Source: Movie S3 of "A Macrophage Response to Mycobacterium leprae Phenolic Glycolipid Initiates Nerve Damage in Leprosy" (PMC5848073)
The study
The authors use transparent zebrafish larvae to watch Mycobacterium leprae, macrophages and myelinated nerves in the living spinal cord, and ask how nerve damage begins.

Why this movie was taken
It is an uninjected control, with no bacteria and no needle wound, for comparison with larvae injected with PBS or bacteria. The larva is mbp:eGFP-CAAX;mpeg1:Brainbow, 4 days post-fertilization, imaged by confocal microscopy in the spinal cord next to the cloaca. Green is the raw fluorescence of myelinating membrane around axons. Red objects are computer-rendered surfaces of macrophages. The blue overlay is also rendered: it marks green autofluorescence from the skin dorsal to the myelinated axons, and is not a cell marker. Single panel. Only part of a 12-hour recording is shown; the printed clock is relative and runs from 1:16:60 to 4:12:00, apparently hours:minutes:seconds. The stated scale bar is 10 µm. An arrow may be added by the authors to point out a macrophage.

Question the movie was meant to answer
Without injection or infection, where are macrophages relative to the myelinated axons, and what do they do over time?

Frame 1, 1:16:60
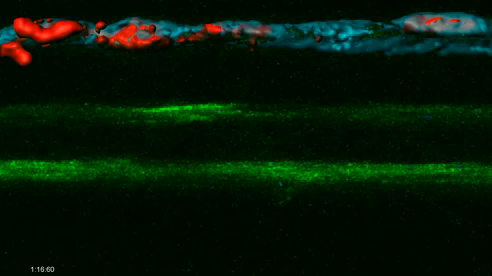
Macrophages in this undisturbed larva lie along the dorsal skin, apart from the myelinated axons. The mbp reporter labels the membrane of myelinating glia, in the cord mainly oligodendrocytes, which wrap axons in insulating sheaths that speed conduction. It shows two lengthwise tracts, probably the dorsal and ventral tracts of the cord. The ventral one is stronger and more continuous, while the dorsal one is faint except for one bright stretch, perhaps a better-wrapped segment or simply one in better focus; in zebrafish, myelination is still under way at 4 days.

The mpeg1 surfaces mark macrophages, which in other tissues survey their surroundings, clear debris and gather at damage or microbes. Here several elongated or lobed bodies lie along the autofluorescent skin. One near the edge of the field extends a blunt, rounded lobe ventrally, but a wide gap still separates it from the dorsal tract. Small fragments within the skin signal may be parts of cells cut up by the rendering, so I would not count cells from them.

No macrophage touches either tract in this view. With neither needle wound nor bacteria, the movie tests whether macrophages visit myelin as part of normal surveillance, the baseline for judging injected larvae. One frame cannot show whether they are moving.

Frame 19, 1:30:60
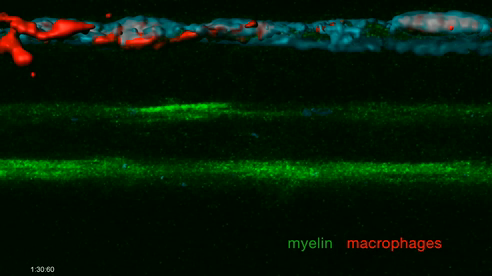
The macrophages are alive and probing, but they stay along the skin. Over 14 minutes, the one lying along the skin near the edge of the field slims from a thick, lobed body into a branched one. Its tapered arm first reaches further along the skin, then pulls back partway. Actin-driven protrusion and retraction probably underlie this, as in other surveying macrophages, letting a cell sample its surroundings without relocating.

The ventral lobe thickens and then narrows at its neck, yet its tip makes no sustained advance toward the dorsal tract. A tiny mpeg1 speck now lies just beyond it, perhaps a fine process whose link is too dim to render, a shed fragment or noise; it too falls short of the myelin. Further along, the macrophage surfaces become patchier, but the skin overlay hides parts of them, so I would not infer movement there.

Both myelin tracts keep their pattern, with no macrophage contact. The faint specks near them belong to the autofluorescence overlay.

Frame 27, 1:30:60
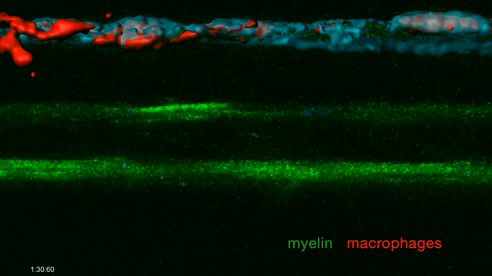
No biological time passes here: the clock stays at 1:30:60 and every macrophage and myelin tract is unchanged, so this is one time point held on screen. The stillness therefore does not show that the macrophages have paused or that the branched cell has settled, and the mpeg1 speck beyond its ventral lobe gains no support as either a process or a fragment.

The held moment does confirm the arrangement. The macrophages remain along the dorsal skin, and even the lobe reaching furthest ventrally ends well short of the dorsal myelinated tract. Whether that lobe later extends, withdraws or carries the cell toward the axons must wait until the clock advances.

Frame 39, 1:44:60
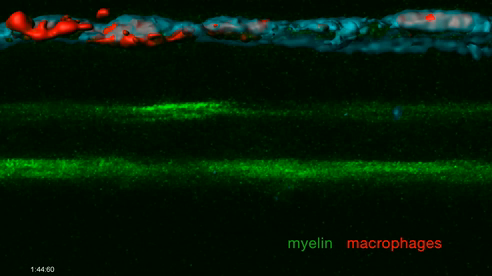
The macrophage nearest the edge of the field gives up its ventral reach instead of following it to the nerve. Within seven minutes the blunt lobe has shifted back toward the skin and the field edge, separate from the arm along the skin, and by 1:44:60 it is gone from view. The remaining macrophage draws in its trailing end, previously cut off by the edge, as a rounded bulb, while its arm still lies along the skin. Actomyosin contraction probably drives this rounding. The lobe may have been retracted, or it may have belonged to a second cell that left the field, so my earlier reading of one branched cell is uncertain.

The mpeg1 speck beyond the lobe also vanishes, which fits a transient process or noise. A small body at the outer skin margin enlarges and rounds up, perhaps part of another macrophage emerging from the overlay.

Both myelin tracts keep their pattern and remain uncontacted, so this ventral excursion was brief and undirected toward myelin as far as the view shows.

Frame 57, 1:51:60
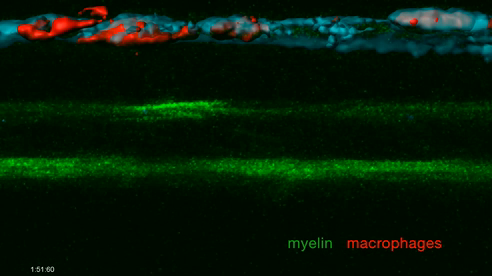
The macrophage nearest the field edge now creeps along the skin rather than toward the nerve. In a single seven-minute step its rounded trailing bulb flattens and moves away from the edge, while its arm reaches further along the skin and tilts toward the outer margin. A front advancing as the rear follows suggests slow crawling, probably actin protrusion coupled to rear contraction, though shape change alone could give part of this shift.

The small body at the outer margin spreads from a round bead into a flat, irregular shape that nearly meets the arm tip. It could therefore be a process of this same cell, not only part of another macrophage as I suggested. More mpeg1 surface also shows in the neighbouring cells, but changing overlap with the skin overlay could expose it.

A new mpeg1 speck appears just ventral to the second macrophage, again a fine process, fragment or noise. It stays far from the dorsal tract, and both myelin tracts remain unchanged and uncontacted.

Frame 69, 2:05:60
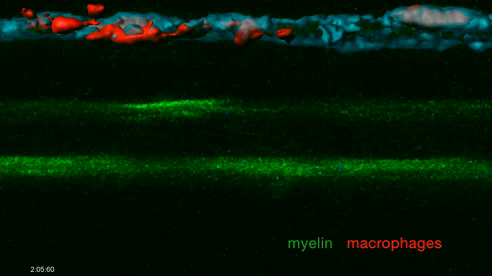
The macrophages keep remodelling within the dorsal skin layer. The one nearest the field edge compacts: over the first seven minutes its trailing part breaks into patches, and by 2:05:60 most visible mpeg1 surface is a rounded body with a short, thin arm. This fits rear contraction and partial arm withdrawal, but the patches near the edge, including a new bead at the outer margin, could be a second macrophage. The outer-margin body joins the arm tip at 1:58:60, then separates and rounds up, so its identity as a process or a neighbour remains open.

The second macrophage extends a tapered process along the skin. In the last seven minutes the third bulges slightly ventrally, and a small mpeg1 body appears beside it, perhaps a process whose connecting neck is unrendered or a surface newly exposed from the overlay.

The speck ventral to the second cell is gone by 1:58:60, favouring a transient process or noise. Neither myelin tract is contacted or visibly altered, so this motility remains local to the skin.

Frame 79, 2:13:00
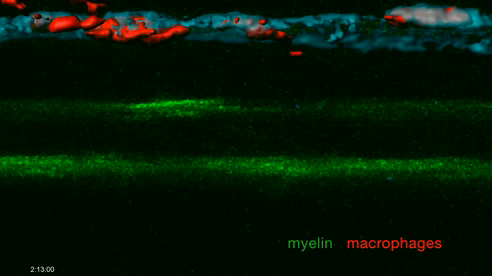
The macrophages keep reshaping within the skin layer, and the only mpeg1 signal to appear on its ventral side remains far from myelin. In seven minutes the cell nearest the field edge turns its thin arm into a thick, blunt lobe that meets the second macrophage in this view, though touching surfaces do not prove cell contact. The second cell's tapered process shortens and broadens, probably a retraction. The bead at the outer margin shifts outward and flattens, more than the slight tissue shift would explain.

The third macrophage loses its ventral bulge and stretches along the skin. Its small companion either merges with its tip, favouring a process, or becomes the new flat body just ventral to the skin; one time step cannot decide. Further along, a short mpeg1 projection appears beside the large overlay-covered surface, perhaps newly exposed rather than extended.

Both myelin tracts keep their pattern without macrophage contact.

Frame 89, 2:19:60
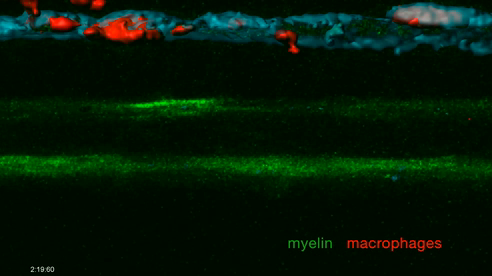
The macrophages alternately gather themselves in and send out short processes, all still at the skin. In seven minutes the second macrophage draws its sprawling surface into one thick, compact body. A separate piece remains where its tapered process lay, perhaps the process tip joined by a neck too thin to render. The cell nearest the field edge also shortens, and the two pull apart, so their apparent meeting was brief.

The third macrophage probably crawls along the skin: its exposed surface now gathers where only its tip lay before, and bends ventrally through a narrow neck to a small bulb, close to the earlier flat body. This favours a process of that cell over a fragment. A faint, overlay-covered surface stays behind, so it may be a separate object. The bulb lies slightly nearer the skin than the flat body did, so the process is not advancing on the nerve. At the outer margin, an mpeg1 surface extends inward toward the skin.

One minute mpeg1 speck appears just ventral to the faint dorsal tract, far from any macrophage. It is probably noise, and too small to call contact. Both tracts otherwise keep their pattern.

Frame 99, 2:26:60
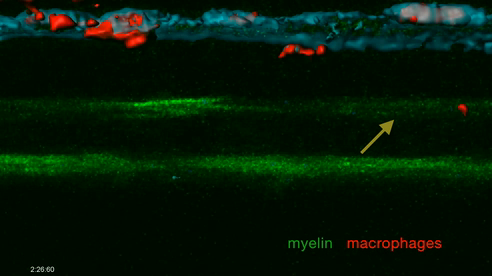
A macrophage, or part of one, now appears at the myelin itself, with no needle wound or bacteria to draw it. Within one seven-minute step, a small, compact mpeg1 body overlies the faint dorsal tract, close to where the minute speck lay. I called that speck probable noise; it now looks more like the first detected part of this cell. No macrophage is seen crossing from the skin, so this one probably came into view from another depth or beyond the field edge, and may be only the tip of a larger cell. Overlap in this view does not yet prove contact. The authors' arrow marks this tract a little short of the body, perhaps anticipating its path.

Along the skin, the third macrophage straightens its bent process into a string of patches just ventral to the overlay, and the second pushes out a short ventral lobe. Both remain far from myelin, whose pattern shows no clear damage.

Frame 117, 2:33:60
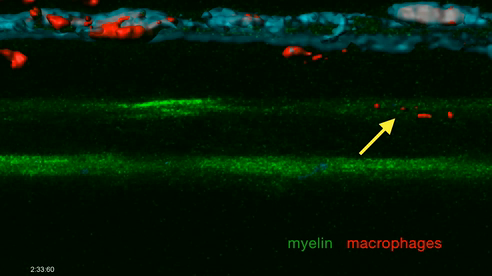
The macrophage at the dorsal tract is probably stretching thin along the myelin. In one seven-minute step, its compact body gives way to a row of small mpeg1 pieces along the faint tract and its ventral margin, reaching past the authors' arrow. The lengthwise alignment suggests one slender cell patrolling the axons, its thin links too dim to render, rather than a cell breaking apart. Several processes or a shift in depth could look similar, and contact remains unproven.

Another macrophage enters at the field edge, in the gap between skin and dorsal tract, with a blunt end inside the field and a tapered part trailing to the edge. It may be the cell that left earlier, but nothing links them. The second macrophage withdraws its ventral lobe, and the third gathers into a bulb with small pieces reaching further along the ventral margin of the skin, probably a thin process ahead of it.

The myelin tracts stay continuous near the macrophage pieces. A sharper streak in the ventral tract, far from any macrophage, probably reflects a slight focus change.

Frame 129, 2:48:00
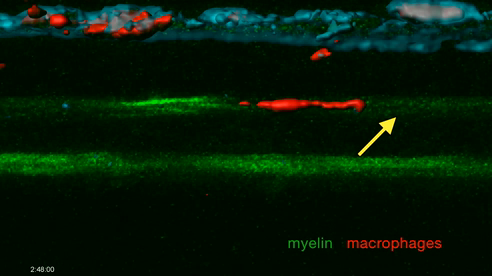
The macrophage at the dorsal tract is crawling along the myelin, reaching ahead first and then bringing its body up behind. By 2:40:60 its thicker body still lies short of the arrow, while a line of small pieces runs past it toward the bright myelin stretch. Seven minutes later the main mass has passed the arrow and lies at and just beyond where the leading pieces were, with a thin trailing part ending in a hooked bulb and a small tip ahead, just short of that stretch. This near-continuous form strongly supports one cell with thin, unrendered links. Probably actin extends the front while contraction pulls up body and rear, with the tract as a guide, though contact is still unproven.

Where the cell has passed, the faint myelin signal persists without an obvious gap, so this looks like surveillance rather than damage; myelin beneath the rendered surface cannot be judged.

The macrophage at the field edge first shifts ventrally, about two-thirds of the way from skin to dorsal tract, then almost completely leaves without reaching it. The third moves on along the skin to where its leading pieces lay and becomes compact again.

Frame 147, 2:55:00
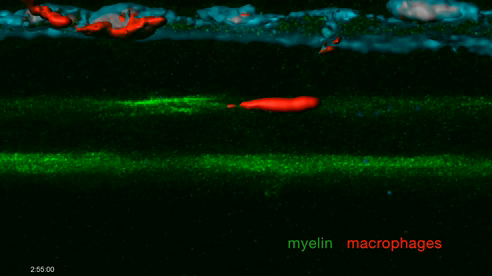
The macrophage on the dorsal tract now hauls in its rear, completing the crawling stroke begun earlier. In one seven-minute step its thin trailing part and hooked bulb disappear into a single thick spindle. The rear end moves much further than the front, where a small tip advances only slightly, to the margin of the bright myelin stretch. The cell therefore shortens as it travels, probably as actomyosin contraction and release of rear adhesions pull the tail into the body. This further supports one cell rather than a row of fragments.

Faint myelin signal remains where the tail lay, with no evident gap, so passage leaves no damage detectable at this resolution.

Along the skin, scattered mpeg1 patches become two elongated bodies, either by cell spreading or because thin links are now rendered. The third macrophage's exposed surface shrinks and lies closer to the skin, and the remnant at the field edge is gone. Only the tract-associated cell remains near myelin.

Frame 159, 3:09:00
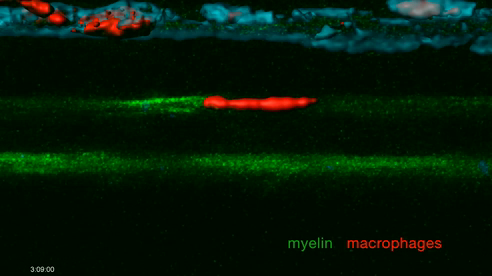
The macrophage on the dorsal tract is stretching along the myelin again, now probing at both ends. By 3:01:60 it sends a thin arm to the bright myelin stretch while a small piece appears behind it, beyond its previous rear. Seven minutes later the arm has thickened into a blunt bulb overlapping the end of that stretch, and the rear piece has gone, leaving a short taper. The thick middle shifts forward only slightly, so this is mostly elongation, probably with actin widening the front as contents flow into it.

The reappearing rear piece means the stroke I called complete at 2:55:00 may have left a tail too thin to render, or the cell briefly probed backward.

The bright myelin beyond the bulb stays intact, and the faint tract behind shows no evident gap, still consistent with surveillance. In the skin, the macrophage nearest the field edge stretches outward, away from the nerve, until it meets the dorsal limit of the view. The third macrophage's exposed surface shrinks to a speck at the skin, by withdrawal or masking by the overlay; no other macrophage approaches myelin.

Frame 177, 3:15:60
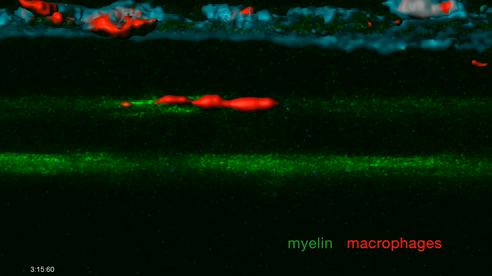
The macrophage on the dorsal tract now moves onto the bright myelin stretch, advancing front and rear together instead of in clear alternation. In one seven-minute step its blunt front becomes a beaded process along the dorsal strand of that stretch, with a tiny mpeg1 tip further ahead, while the rear taper draws forward by a similar distance. The thick body also shifts forward, but the swelling where the front bulb lay stays almost in place. This suggests cell contents flowing through a thin process, probably extended by actin and pushed by rear contraction. Myelin signal shows through the tiny tip, whereas the body covers the myelin completely. The tip therefore probably lies among the sheaths or just behind them, and the body on their near side. Following one strand so closely, with this depth cue, strengthens the idea that myelinated axons guide the cell, though it does not prove contact.

Myelin remains visible between body and tip, along the ventral strand and where the rear lay, so no damage is evident.

A small, curved mpeg1 body appears at the opposite field edge between skin and dorsal tract, perhaps a process or another macrophage arriving. The other macrophages stay at the skin.

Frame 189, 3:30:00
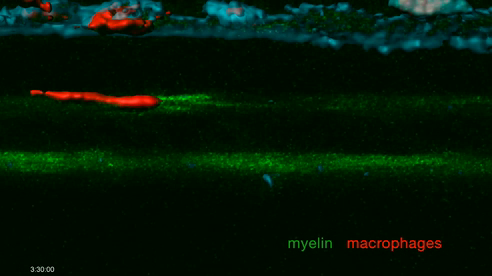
The macrophage on the dorsal tract crawls past the bright myelin stretch, pulling up its rear and then extending ahead again. By 3:23:00 its beads and separate tip have become one smooth body, almost certainly a single cell, and its rear has advanced further than its front, so it shortens, probably by actomyosin contraction. By 3:30:00 the front leads slightly, thinning into an arm with a small separate piece at its tip. The rear has moved almost one body length in 14 minutes, a fast, directional patrol.

This passage lets us judge myelin that lay beneath the cell: two strands reappear behind it, bright and without an obvious gap. That strengthens surveillance over damage, at this resolution. The leading tip now lies at the dorsal margin of the tract, perhaps drifting off it.

The curved mpeg1 body near the opposite edge is gone by 3:23:00, so it was a brief visitor, a process or noise. In the skin, the macrophage nearest the field edge moves outward, away from the nerve, and mostly passes beyond the dorsal limit of the view. The second stays in place, still changing shape.

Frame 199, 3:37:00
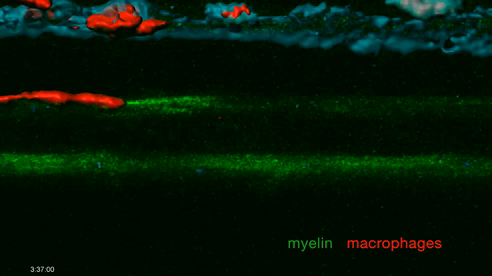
The macrophage on the dorsal tract keeps patrolling at speed, its front now leaving the field while its rear follows. In one seven-minute step the rear advances about as far as the front must have moved to cross the edge. The separate tip is now replaced by a continuous thin arm, again supporting one cell with a link too fine to render. Two swellings joined by a waist suggest cell contents being pushed forward, probably by rear contraction, but total length can no longer be measured.

The arm arches slightly dorsally, then slopes back toward the tract, so my suggestion that the tip was drifting off it now looks less likely. Behind the rear, newly uncovered myelin is a sharp, bright strand without an obvious gap, so passage again leaves no visible damage.

A skin macrophage gathers into lobes and extends one along the skin; another surface brightens through the overlay, perhaps only unmasked. A new mpeg1 speck ventral to the dorsal tract is too small to identify, though an earlier one preceded this cell's appearance.

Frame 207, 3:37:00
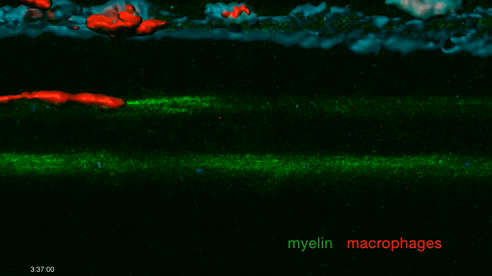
No biological time passes here: the clock stays at 3:37:00 and every macrophage and myelin strand is unchanged, so this is one time point held on screen. The patrolling macrophage has therefore not paused on the dorsal tract, and the waist between its two swellings cannot be read as stable or as contents still moving forward. The mpeg1 speck ventral to the tract likewise gains no support as a real cell part just because it persists.

The held moment does show how closely the macrophage fits the nerve: its rear tip lines up end to end with the bright myelin strand it has just uncovered, as expected if the cell follows that strand, although overlap in this view still cannot prove contact. The other macrophages remain at the skin. Whether this cell leaves the field completely or turns back must wait until the clock advances.

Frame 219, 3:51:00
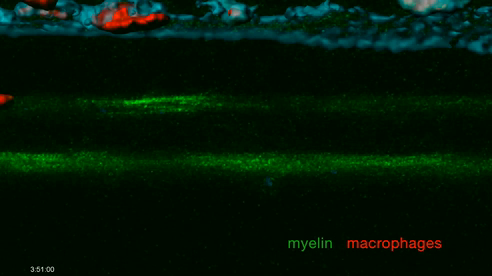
The macrophage nears the end of its run along the dorsal tract, with only its tail left in the field and no sign of stopping or turning back. Its rear advances by similar distances in two successive seven-minute steps. A thick rear bulb with a narrower part ahead gives way to only a tapered tip at the edge, so contraction is probably still driving the tail after the front. About 84 minutes after it first appeared at this tract, no part of the cell stays attached along the path it has cleared.

Behind it, the bright strands persist, and fainter myelin signal continues to the edge without an obvious break or debris. The bright strand still ends where the rear lay at 3:37:00, so that end-to-end fit may have been coincidence, weaker evidence of guidance than I suggested.

The mpeg1 speck ventral to this tract is gone by 3:44:00, with no cell following, favouring noise or a transient process. One skin macrophage tilts its lobe outward, then gathers into a broader body; it stays local.

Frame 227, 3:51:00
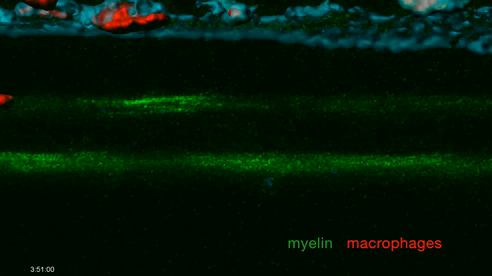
No biological time passes here: the clock stays at 3:51:00 and every macrophage and myelin strand is unchanged, so this is one time point held on screen. The macrophage's tapered tail at the field edge has therefore not stalled or anchored on the dorsal tract, and its front, beyond the edge, could have slowed or turned unseen.

The held moment does show the tract almost free of macrophages again. The bright myelin strands that the cell passed over remain, and no second macrophage has taken its place, as expected after a passing visit rather than recruitment to damage. The other macrophages lie at the skin. Whether the tail clears the field or the cell comes back must wait until the clock advances.

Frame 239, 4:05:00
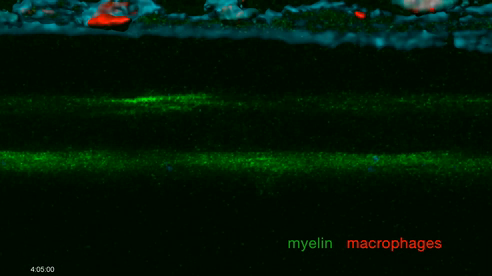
The macrophage clears the dorsal tract, ending a visit of about an hour and a half without staying to gather or feed in this view. Its tail leaves the field within the first seven minutes, so it had not anchored at the edge, and neither it nor another macrophage appears at the tract by 4:05:00. Recruitment to damage would more likely hold the cell or draw in others, so the sequence fits passing surveillance, though its behaviour beyond the edge is unknown.

The last myelin uncovered, where the tail lay, carries faint signal up to the edge, and the bright stretch persists, so no damage is visible along the cell's path.

In the skin, the most exposed macrophage shortens into a compact body, mostly in the second step, either by contraction or partly through masking by the overlay. A smaller mpeg1 body beside it shows at 3:58:00 and is then lost from view, while another appears further along, near the large overlay-covered surface. These changes remain local to the skin.

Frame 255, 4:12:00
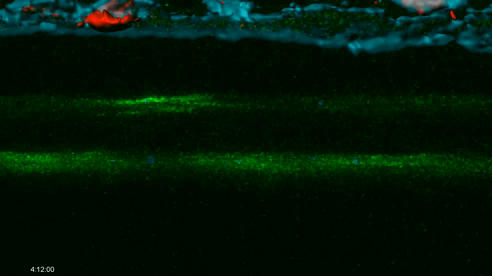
The macrophages are again confined to the dorsal skin, with none at the myelin, though fewer are exposed than at the start: the one once nearest the field edge has moved outward from view. The dorsal tract has now stayed clear for at least 14 minutes, with no return visit and no second cell recruited in this view. In this last step, the most exposed skin macrophage changes from a compact, smooth-edged body into a broader one with small projections at its ends, probably actin-driven probing after contraction, without moving toward the nerve.

The small mpeg1 body near the large overlay-covered surface disappears, and a thin one appears on that surface's far side. The jump is long for one step, so these are more likely different pieces, exposed or hidden by the overlay, than one crawling cell.

Both myelin tracts persist without an obvious gap. Since the start, the visited bright stretch and the unvisited ventral tract have both dimmed by about 30%, so bleaching or a focus change is more likely than myelin loss caused by the visitor. In this larva, then, a macrophage can patrol myelinated axons and leave without needle wound, bacteria or visible damage, so a brief visit alone need not signal injury.

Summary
In this uninjured, uninfected larva, macrophages reshape within the dorsal skin while myelinating glia maintain two tracts of wrapped axons. From 1:16:60 to 2:19:60 the skin macrophages extend and retract short processes, and no definite macrophage reaches myelin. At 2:26:60 a compact mpeg1 body appears over the dorsal tract, its origin unseen. It stretches lengthwise by 2:48:00, then travels along the tract, its front and rear sometimes advancing in turn and sometimes together. It reaches the bright myelin stretch by 3:09:00, passes it by 3:30:00 and has left the field by 3:58:00, with no return by 4:12:00. Actin-driven protrusion at the front and contraction at the rear probably power this crawl. Meanwhile another macrophage enters the gap between skin and tract and leaves without reaching myelin (2:33:60 to 2:48:00), one probably crawls a short way along the skin (2:13:00 to 3:01:60), and one moves outward from view (from 3:01:60). Myelin is still present wherever the visitor uncovers it, without an obvious gap. Both tracts, visited or not, dim by about 30%, probably from bleaching or focus. The sequence fits surveillance, with no evidence of recruitment to damage.

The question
Without injection or infection, most macrophages lie in the dorsal skin, apart from the myelinated axons, and remodel or crawl there (1:16:60, 2:05:60, 4:12:00). One macrophage nevertheless travels along the dorsal tract for about 90 minutes and leaves without gathering others or visibly damaging myelin (2:48:00 and 3:37:00, with the cleared tract at 4:12:00). The ventral tract is never clearly visited. The movie answers clearly where macrophages lie in this view and that one can move along a tract. It answers only partly whether they touch myelin: at 3:15:60 myelin signal shows through the visitor's tip, which places the tip close to the sheaths in depth but does not prove contact. In the second example, Movie S4, a macrophage also reaches the dorsal tract, crossing it rather than following it, so such visits are not unique to this larva. Two larvae cannot show how common they are or exclude subtle damage.

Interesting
1. The visiting macrophage follows the tract lengthwise and never turns back in view. Axons or myelin may guide it, or it may simply be confined between tissues. The path is clear but the guide is uncertain. Three-dimensional tracking with axon and vessel reporters, in larvae with reduced myelin, could separate these.

2. The visitor crosses almost the whole field, while the skin cells move only short distances. It may be a microglial cell: in uninjured 3-day larvae, about 30% of mpeg1-labelled spinal microglia patrol up and down the cord, averaging 98 µm per hour [PMC4553390]. The ectoderm-derived mpeg1 cells of the skin appear from about 15 days [PMC7237208], so they are an unlikely explanation for the skin cells here. A macrophage passing through from outside the cord remains possible, because the entry was unseen. Microglial markers, lineage tracing or Brainbow colours could test it.

3. The large mpeg1 surface embedded in the skin overlay keeps a similar oval shape while fully in view. It is then carried partly out of view as the outer skin shifts dorsally. It may be a resting macrophage or an autofluorescent pigment cell rendered as one. I moderately favour the second, since its signal coincides with autofluorescence and Movie S4 shows several similar ovals in a row along the skin. Imaging siblings without the mpeg1 transgene, or spectral unmixing of raw data, would decide.

